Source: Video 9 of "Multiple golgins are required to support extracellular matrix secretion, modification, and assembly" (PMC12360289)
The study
The authors use CRISPR to knock out one of two Golgi organising proteins (golgins), GMAP210 or Golgin-160, in human RPE1 retinal pigment epithelial cells, and test what each does in Golgi organisation and in the secretion of extracellular matrix proteins.

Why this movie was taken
It is one of three matching movies (wild type, GMAP210 knockout, Golgin-160 knockout) of a RUSH assay, which holds a cargo in the ER on a hook and releases it when biotin is added. This is a Golgin-160 knockout cell (clone KO1). Magenta is SPARC, a secreted matrix protein, tagged with mScarlet-i and a streptavidin-binding peptide and stably expressed. Green is mannosidase II-BFP, a Golgi marker. The streptavidin-KDEL ER hook is not visible. Single panel, single-plane spinning disk confocal, 37°C. The clock (mm:ss) gives time after biotin, from 05:00 to 44:56; one frame was taken every 500 ms, but the file holds only about 480 distinct images. Scale bar 10 µm.

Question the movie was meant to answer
Once released from the ER, how does the distribution of SPARC change over time, relative to the Golgi marker and the rest of the cell, when Golgin-160 is missing?

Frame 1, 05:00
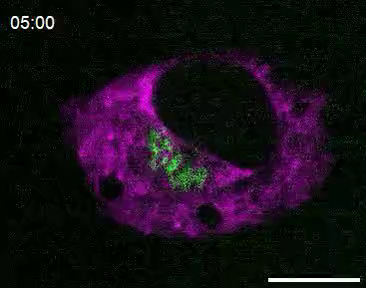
This cell is caught with most of its SPARC still in the ER, five minutes after biotin began freeing it from the KDEL hook. SPARC fills the cytoplasm out to the cell edge and rims the dark, SPARC-free nucleus, densest beside it where ER sheets probably pack together. The mannosidase II Golgi lies against the nucleus as a band of adjoining clumps, roughly 9 µm long, with no clear SPARC enrichment over it. A few brighter SPARC spots could be cargo gathering at exit sites or just dense ER; a single plane cannot tell.

Normally, a soluble matrix protein like SPARC leaves the ER at COPII exit sites, travels in carriers along microtubules toward the centrosome, crosses the Golgi while its glycans are processed, and leaves the trans side in carriers that fuse with the plasma membrane. Golgins are long coiled-coil proteins that tether membranes and help hold the Golgi together; in other work, Golgin-160 has been linked to dynein recruitment, which keeps the Golgi near the centrosome. Here the Golgi remains juxtanuclear without it, though its clumpiness cannot be blamed on the knockout from one cell. The synchronised wave will test whether SPARC still reaches this Golgi, passes through and leaves the cell.

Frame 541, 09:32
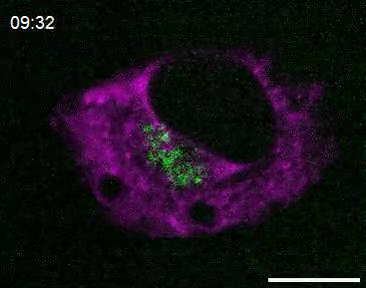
Most SPARC is still in the ER more than nine minutes after biotin: it continues to rim the nucleus and fill the cytoplasm, and no bulk wave has reached the mannosidase II Golgi. SPARC over the marker stays level with the cytoplasm just around it throughout, so the few pale points within the clumps nearest the nucleus are better read as ER lying against the Golgi than as first arrivals. A bright SPARC spot on the far side of the nucleus from the Golgi persisted from about 05:20 to beyond 08:20, then dimmed by 09:00 or left the plane. It was probably cargo concentrated at an exit site, though dense ER remains possible.

Biotin normally displaces the hook quickly, so the slower steps are probably loading into COPII exit sites and transport inward. Some lag is expected in RUSH assays, so this delay alone cannot be blamed on losing Golgin-160. The Golgi clumps gradually shifted against one another into a more continuous band, still juxtanuclear, as a mobile, remodelling organelle would.

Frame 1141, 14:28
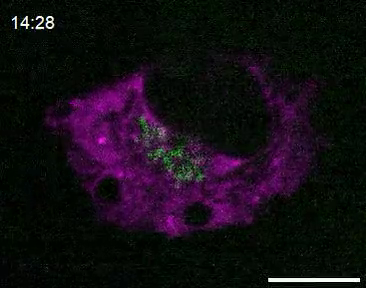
SPARC has still not measurably entered the Golgi, and a large pool remains in the ER. Pale patches over mannosidase II spread through the clumps from about 11:08 and persist to 14:28, but SPARC there stays level with the cytoplasm around the Golgi and does not rise. It is the marker that changes, losing about a third of its signal between 10:40 and 11:30. SPARC along the far side of the nucleus and over its outer rim dims in the same minute, so the cell probably shifted through the focal plane. The paler look therefore reports a weaker Golgi marker over a steady ER background, and the thinning on the far side cannot be read as ER emptying.

A compact SPARC spot about 4 µm from the Golgi also sharpens at 11:24–11:36, then keeps much the same brightness and barely moves. A carrier on microtubules would usually travel that far within seconds, and in other mammalian cells COPII exit sites are long-lived and stay attached to the ER (PMC7390636). It is more likely an exit site that came into focus than cargo newly building up, though a stationary endosome or lysosome is possible. No SPARC is seen leaving the Golgi, as expected if none has yet arrived in bulk.

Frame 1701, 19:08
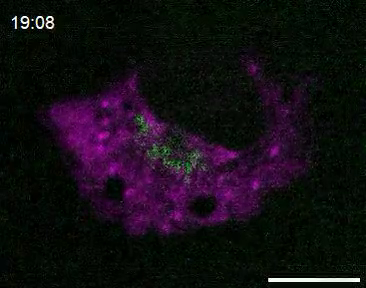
SPARC is held in a scatter of discrete, slow-moving spots while most of it still appears to be in the ER. The compact spot seen earlier persists on the Golgi side, another stays near the far side of the nucleus throughout, and by 19:08 several stand out more sharply across the cytoplasm. Their number does not clearly grow: about twenty are distinct, much as at the start. Many lie well away from mannosidase II. Their spread and low mobility fit cargo concentrating at ER exit sites or in nearby ER–Golgi intermediates, although post-Golgi carriers and lysosomes cannot be excluded without markers.

The Golgi stays juxtanuclear, and SPARC over it remains no denser than in the cytoplasm around it, so there is still no sign of Golgi entry. The pale overlap is best explained by nearby ER, though slow entry, or exit keeping pace with entry, would also leave no peak. A SPARC-rich lobe brightens at the Golgi-side cell edge, clearest from 16:04, probably reflecting local ER density or cell thickness, since its diffuse signal does not look like carriers fusing there. Secretion is still not demonstrated.

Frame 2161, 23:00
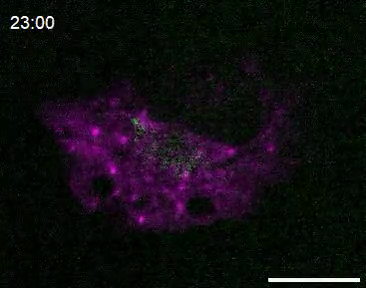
SPARC's diffuse, ER-like signal is thinning, by about a quarter since 20:00, while compact spots hold or gain brightness. Cargo may be shifting from the ER network into punctate compartments, but a focus change accounts for at least part of this. Mannosidase II loses about half its signal between 21:00 and 23:00, the SPARC-filled arm around the nucleus fades with it, and faint SPARC appears over the nuclear region by 23:00. A plane moving onto the spots would brighten them as the ER falls away, so the amount that has really left the ER cannot be read here.

A spot beside a SPARC-free vacuole sharpens yet barely moves for nearly four minutes, and another becomes prominent on the Golgi side from 21:44. Such stability still favours exit sites or ER–Golgi intermediates, although endolysosomes remain possible. By 22:20–23:00, several spots lie between the Golgi's outer edge and the cell periphery; their direction of travel, if any, is unresolved.

Mannosidase II fades into a diffuse juxtanuclear patch, which fits defocus with some bleaching rather than Golgi dispersal. SPARC over it is barely denser than around it, and its dimming does not establish secretion.

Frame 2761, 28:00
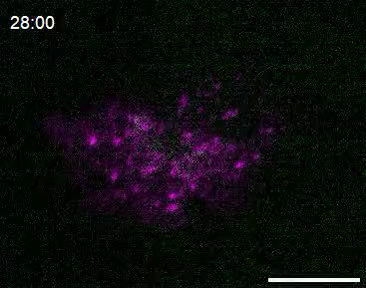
SPARC's ER-like pool keeps thinning at a steady pace, losing roughly a third of what remained at 23:00, and more of the visible cargo now sits in compact and elongated compartments. The number of distinct spots grows from about twenty to thirty-five, mostly after 25:00. Bleaching and a focus shift probably contribute to the fall: SPARC patches now appear over the nuclear region, the vacuole nearest the Golgi-side spots loses its outline, and the Golgi marker fades further.

Two spots on the Golgi side persist throughout, still fitting exit sites or ER–Golgi intermediates. Others, especially nearer the Golgi and toward the cell edge opposite the nucleus, change shape and arrangement within a minute, and several are elongated by 27:08–28:00, as expected of tubular carriers or remodelling intermediates. SPARC also collects in irregular patches bordering and partly overlapping the faint mannosidase II region, which by 28:00 holds about a third more SPARC than the cytoplasm around it. This is the first real hint of Golgi arrival without Golgin-160. It is still modest, because SPARC over the Golgi has hardly risen while its surroundings have emptied, and whether the patches are entering, inside or leaving the Golgi is unresolved. Release at the cell surface is still not seen.

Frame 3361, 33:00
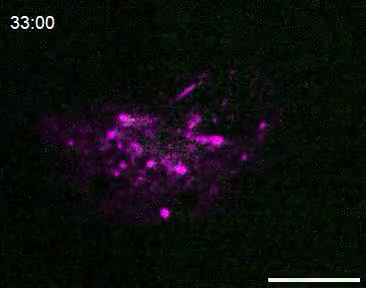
SPARC is now arriving at the Golgi region: it has concentrated into bright spots and tubules in and around it, while the ER-like pool is down to a faint haze. Several structures flanking the faint mannosidase II signal brighten from about 30:28, and SPARC overlaps its clearest remaining patch. SPARC over the marker rises by about half between 28:00 and 32:00 while the marker itself stays level, so a focus change alone is an unlikely cause. Loss of Golgin-160 therefore does not stop cargo from reaching the Golgi area.

From 29:40, tubules 2–5 µm long point outward from this region, some over the nuclear area. Their roughly radial layout suggests membranes drawn along microtubules. One of them thickens and brightens near the same place to 33:00; such persistence fits a stretched Golgi or intermediate compartment better than a free carrier, which would normally move away within seconds.

The outermost persistent spot on the Golgi side fades by 31:20, weakening its reading as a fixed exit site. Near the cell edge opposite the nucleus, a round spot more than doubles its SPARC from 28:00 to 31:00 and then lingers; it is filling, as an intermediate, an endolysosome or a stalled carrier might. No fusion or release is visible.

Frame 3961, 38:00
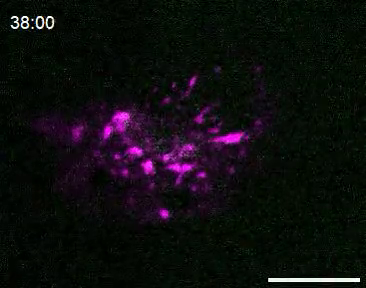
SPARC is now held mainly in a few larger compartments around the Golgi region, while the ER-like haze stays low, and one outlying compartment passes cargo inward. The round spot near the cell edge loses more than half its SPARC within four seconds at 34:52, as a thin tubule and a bright bead appear between it and the bar on the Golgi's outer side. By 34:56 the bead has joined the bar, having crossed about 3.5 µm, and the tubule is gone soon after. Nearby structures do not dim, so this is not a focus jump. It looks like inward transfer along a microtubule, at a speed motors can reach, and makes an ER–Golgi intermediate more likely than a lysosome. The spot then partly refills or moves back into the plane and stays put.

Bright patches border the faint mannosidase II signal, and a pale band of overlap persists from about 34:40, making SPARC in or against the Golgi more convincing. The brightest patches beside the marker could be pre-Golgi intermediates, cisternae with little mannosidase II, or post-Golgi membranes.

The thick tubule flanking the Golgi shifts outward by roughly 2 µm. It sends a thin extension toward the cell edge around 35:32–36:20, then shortens to a dense wedge by 38:00, suggesting a tethered compartment pulled by motors. The tubule over the nuclear area becomes shorter pieces and dots from about 37:08, consistent with fission or with parts leaving the plane. Secretion remains undemonstrated.

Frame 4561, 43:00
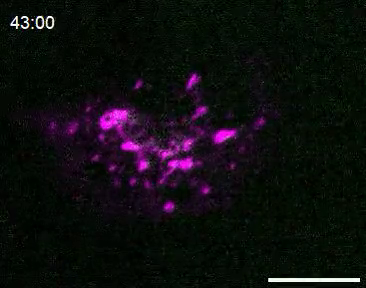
SPARC stays concentrated in a small set of compartments that remodel around the Golgi instead of emptying, while the ER-like haze stays low. The thick tubule flanking the Golgi alternately stretches (39:40, 41:20) and shortens (40:28, 42:12), between about 4 and 2.5 µm, with little net travel. This supports a tethered membrane under changing motor pull, though tilting through the plane could mimic it.

Next to the mannosidase II signal, two separate SPARC patches join by about 39:20, and from 42:40 they form a loop around a dim centre. They may have fused, or a curved cisterna or tubule may have come into focus. A bridge of SPARC also links them to the next patch along the Golgi by about 39:20 and persists to 43:00, so cargo-bearing membranes here look like parts of a partly connected ribbon. A bar on the Golgi's outer side breaks into pieces around 40:28–41:44, is continuous again by 42:00, then shows a thin extension at 43:00, so transient gaps need not mean fission.

Pale SPARC patches keep overlapping mannosidase II, strengthening the case for cargo in or against the Golgi without Golgin-160. Small spots appear and disappear toward the periphery, and the spot near the cell edge lingers. Some may be post-Golgi carriers, but no release is seen.

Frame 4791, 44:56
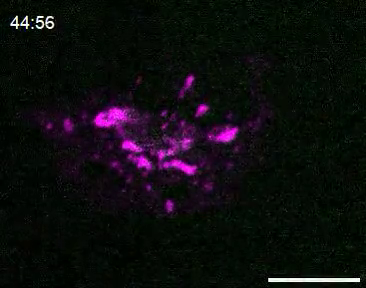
Forty-five minutes after biotin, SPARC has largely left the ER but stays concentrated in compartments around the Golgi. These look partly connected: the bridge from the loop to the next patch is still present and fades only toward 44:56, while thinner links come and go between that patch and the one beyond it. The loop keeps its dim centre until 44:52 and looks filled only in the last frame, which is too brief to count as a change. Soluble cargo would normally fill a swollen lumen, so a curved cisterna or tubule fits better.

The bar on the Golgi's outer side thins at its middle into two lobes around 43:56–44:16, then becomes a continuous strip nearly 4 µm long by about 44:30, with a thin extension at one end. This fits a flexible membrane whose thin links leave the plane, though fission and fusion remain possible.

Pale SPARC still overlaps mannosidase II, so without Golgin-160 cargo probably reaches the Golgi. Small peripheral spots come and go and the spot near the cell edge dims slowly, but neither bulk Golgi emptying nor release is seen. Whether export is slowed needs secretion measurements on many cells.

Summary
Biotin frees SPARC from its ER hook. Soluble cargo then normally leaves through COPII exit sites, moves along microtubules to the Golgi, is processed there and leaves in carriers for the cell surface. In this Golgin-160 knockout cell, SPARC filled the ER from 05:00 and rimmed the nucleus, while mannosidase II marked a compact Golgi beside it. SPARC over that Golgi stayed no denser than the cytoplasm around it until about 21:00; the pale overlap from 11:08 came from a dimmer, partly defocused marker. About twenty slow-moving spots, probably exit sites or ER–Golgi intermediates, persisted over this time. The ER-like pool thinned steadily from about 21:00 to 28:00, although focus drift and bleaching exaggerated the loss. From 28:00 to 33:00 SPARC gathered in bright spots and tubules in and around the Golgi. At 34:52 a spot near the cell edge lost over half its SPARC as a tubule and bead linked it to a Golgi-side bar. From 38:00 to 44:56 SPARC stayed in larger, partly connected, remodelling compartments. Neither bulk emptying nor release at the surface was seen.

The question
Partly answered. Without Golgin-160, SPARC shifts from a cell-wide ER pattern (05:00) through scattered spots to compartments clustered around the Golgi (33:00–44:56). SPARC over mannosidase II roughly doubles between 28:00 and 40:00, so cargo reaches the Golgi or lies against it. In the matching wild-type cell the rise begins at about 17:00–19:00 and forms one compact juxtanuclear cluster with few outlying spots, while the knockout cell carries several times as many spots and tubules outside the Golgi. Later, more scattered arrival would fit the slowed ER-to-Golgi transport of another cargo after Golgin-160 knock-down (PMC4620150), where the Golgi also fragmented. One cell of each type, with focus drift in this one, cannot establish that. Passage through the Golgi and secretion are not shown. The SPARC in view does not fall between 28:00 and 44:56, which is compatible with slow or incomplete export.

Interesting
1. Much of the brightest SPARC borders mannosidase II from 33:00 onward. It could occupy intermediates, cisternae poor in this enzyme, or trans-Golgi membranes. The wild-type cell shows a similar proportion beside the marker, so this is probably not a knockout effect. Staining fixed time points for ERGIC-53, GM130 and TGN46 in z-stacks would identify the compartments.

2. Several SPARC tubules and bars stretch, shorten and appear to break and rejoin while staying near the Golgi, and a bridge links neighbouring patches from about 39:20. They may be tethered membranes under motor pull. I am moderately confident of the remodelling, less of its cause. Fast volumetric imaging with labelled microtubules, with and without nocodazole or acute dynein inhibition, would test it.

3. The spot near the cell edge fills from 28:00 to 31:00, then at 34:52 appears to send cargo about 3.5 µm inward to the Golgi's outer bar within about eight seconds. Inward movement without Golgin-160, proposed to recruit dynein to Golgi membranes, would mean another adaptor can act. The abrupt loss is clear; the direction rests on two frames. Live ERGIC-53 or Rab1 and LAMP1 markers, with tracking of many such events in wild-type and knockout cells, would test it.

